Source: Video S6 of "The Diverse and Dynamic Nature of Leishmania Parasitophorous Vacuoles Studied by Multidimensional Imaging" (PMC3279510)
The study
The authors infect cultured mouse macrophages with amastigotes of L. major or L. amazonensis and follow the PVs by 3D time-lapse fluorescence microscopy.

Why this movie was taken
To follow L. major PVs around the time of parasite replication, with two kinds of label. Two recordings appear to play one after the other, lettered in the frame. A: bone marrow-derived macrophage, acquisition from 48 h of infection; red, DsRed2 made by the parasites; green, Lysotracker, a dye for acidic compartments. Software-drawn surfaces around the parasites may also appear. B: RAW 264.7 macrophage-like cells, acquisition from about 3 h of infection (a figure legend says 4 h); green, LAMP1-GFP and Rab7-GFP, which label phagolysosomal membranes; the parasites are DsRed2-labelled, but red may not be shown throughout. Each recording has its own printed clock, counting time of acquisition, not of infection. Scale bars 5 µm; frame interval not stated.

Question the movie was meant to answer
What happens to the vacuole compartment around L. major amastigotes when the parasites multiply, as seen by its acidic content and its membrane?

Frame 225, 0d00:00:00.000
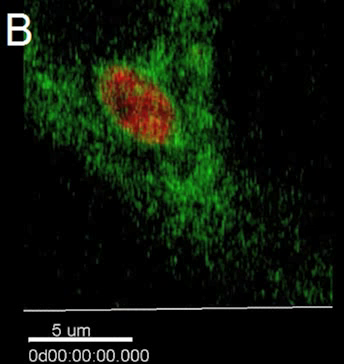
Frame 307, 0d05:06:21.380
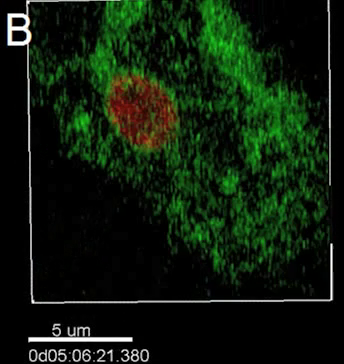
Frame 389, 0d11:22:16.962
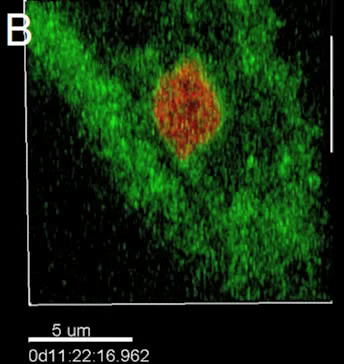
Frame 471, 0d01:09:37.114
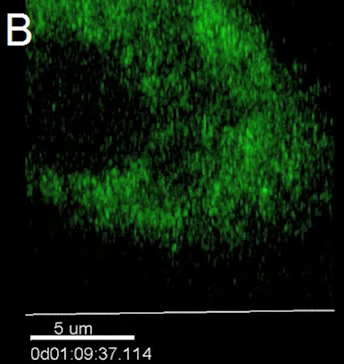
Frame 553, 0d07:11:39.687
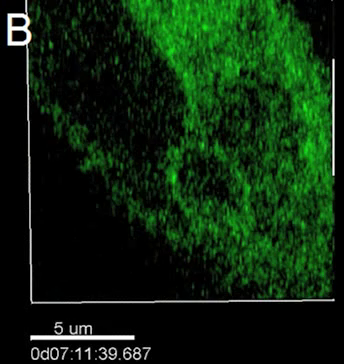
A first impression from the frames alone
Host LAMP1/Rab7 signal enters the cleavage plane before the parasite signal visibly splits. Seen: faint GFP lies inside the vacuole outline at 12:04, a full-width GFP seam is present at 12:32 when the DsRed2 dip is still slight, and the dip deepens from 12:59. The seam persists to 13:41. Inference: host membrane may follow the furrow with almost no lag, or occupy it from the start, so the tight vacuole divides during cytokinesis and not after it. A tilted furrow or membrane over the cleft could give the same order, and blur would hide a narrow DsRed2 gap. This is one division.

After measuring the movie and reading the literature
Host membrane line appears before parasite looks split
In one filmed division of a Leishmania parasite inside its snug host compartment, a line of host membrane label shows across it about 14 to 40 minutes before the parasite's own colour looks split, but flattening a 3D stack into a picture can give that order even if membrane and furrow move in together.

The test that would settle this, reading the raw z-stacks, cannot be run here, and everything below rests on one division (1 of 1 with a membrane label).

A Leishmania major amastigote fits its host vacuole closely, so when it divides the host membrane must divide too. The first reader noticed that a line of host membrane label (LAMP1/Rab7-GFP) crosses the parasite before its red label visibly parts, and suggested that the vacuole divides during cytokinesis.

The order is there in the picture. GFP contrast at the seam is 1.68 at 12:18, 1.93 at 12:31 and 2.03 at 12:45, against at most 1.46 in 126 matched control searches. Red on the same line is 0.98, 0.94 and 0.86, first below the controls at 12:45 (p 0.03) and clear at 12:59 (0.74). Injected red dips of 20% are found in 75 of 84 tries, so a large earlier dip was not missed. Three results weaken this: 12:04 and 12:18 fail an unrestricted search; red a few pixels beside the seam is already 0.85 at 12:31 (p 0.055); and small notches in the parasite outline on the seam axis appear at 11:08-11:50, no larger than chance ones.

The lead cannot be read as biology. The published panel from this recording is a maximum-intensity projection. A bright sheet seen edge-on survives projection even at part depth; a dark cleft is filled in by uncut parasite above or below it. In a simulated 4 µm body whose cleft and membrane advance together along the viewing axis, GFP is 1.6-1.9 with red 0.92-0.98 at 20-50% depth, and red 0.76-0.85 at 70%, close to the measured path with no lag built in. A furrow entering in the picture plane does not give this, so the fit depends on an assumed direction.

The paper reports the seam at 12:31 in this cell but as the end of a two-step process: parasite division from 10:40, vacuole fission on average 109 minutes later in five recordings. Those recordings count against synchrony. In the projected movie I see no red split at 10:40, so the movie does not display the stated interval, but it does not refute it. Fixed cells in Fig 4B show host membrane furrows in dividing parasites.

Coupled division of vacuole and occupant is described for L. donovani (PMC12453208) and Salmonella (PMC12077215). What is seen is an order in a projection; membrane in the furrow, synchrony and mechanism are untested.

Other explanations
1. The paper's two-step order: parasite divides first (from 10:40), vacuole at 12:31. About 35%. For: 5 recordings with 108.8±11.8 min; a narrow or tilted red cleft is nearly invisible in MIP (0.1 µm gap at 10° tilt gives 0.91); weak notches at 11:08-11:50. Against: no red split on the seam axis beyond noise before 12:45 and none visible when enlarged.

2. Membrane in a shallow groove over the parasite, or above/below it. About 15%. For: a furrow only 20% deep gives GFP 1.6-1.9 and red 0.96-1.00. Against: at 12:59 and later red dips along the same line, so a cleft does form there.

3. Host membrane truly leads into an uncleft parasite. Under 5%: it stays outside the parasite surface (established knowledge).

4. Noise or codec. Under 3% from 12:31 on (all six time points beyond the null maximum; chroma simulation); possible for 12:04-12:18, which fail the unrestricted search.

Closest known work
Nearest: PMC3279510 (source, opened). Same cell and seam, opposite stated order. Left as new: only that in this one division the projected red shows no split before the membrane line.

PMC12453208 (L. donovani, opened by passages). TSG101 in the plane of scission between emerging daughter vacuoles while the two parasites are in the act of dividing; ALIX loss blocks scission and replication. Same idea of coupling; fixed cells, other species, no membrane-versus-cleft order.

PMC12077215 (Salmonella, opened by passages). States that bacterial and vacuole division are synchronous. Same kind, other organism.

PMC2998430 (opened by passages). L. major vacuoles undergo fission as parasites divide; no timing.

PMC7297907 (review). Keyword read found no match for fission.

PMC4534133 (Kharon1). Search result only, not opened.

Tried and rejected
- Codec colour blur hiding the red dip: simulated, effect 0.02 or less.
- Red leaking into GFP: the GFP-only replay shows the seam.
- Red dips of 0.82-0.90 at 9:31-10:40 as an early split: enlarged views show round dark spots that come and go, not a line; no firm conclusion.
- A plain tilted furrow as the whole cause: 10° tilt lowers GFP to 1.43, below the measured 1.9; a partly deep furrow fits.
- Red simply less sensitive than GFP in my measurement: not so; injected red dips are found more readily than GFP lines of equal percentage. The projection bias is a separate matter.
- Movies S5 and S7 as repeats: no membrane label.

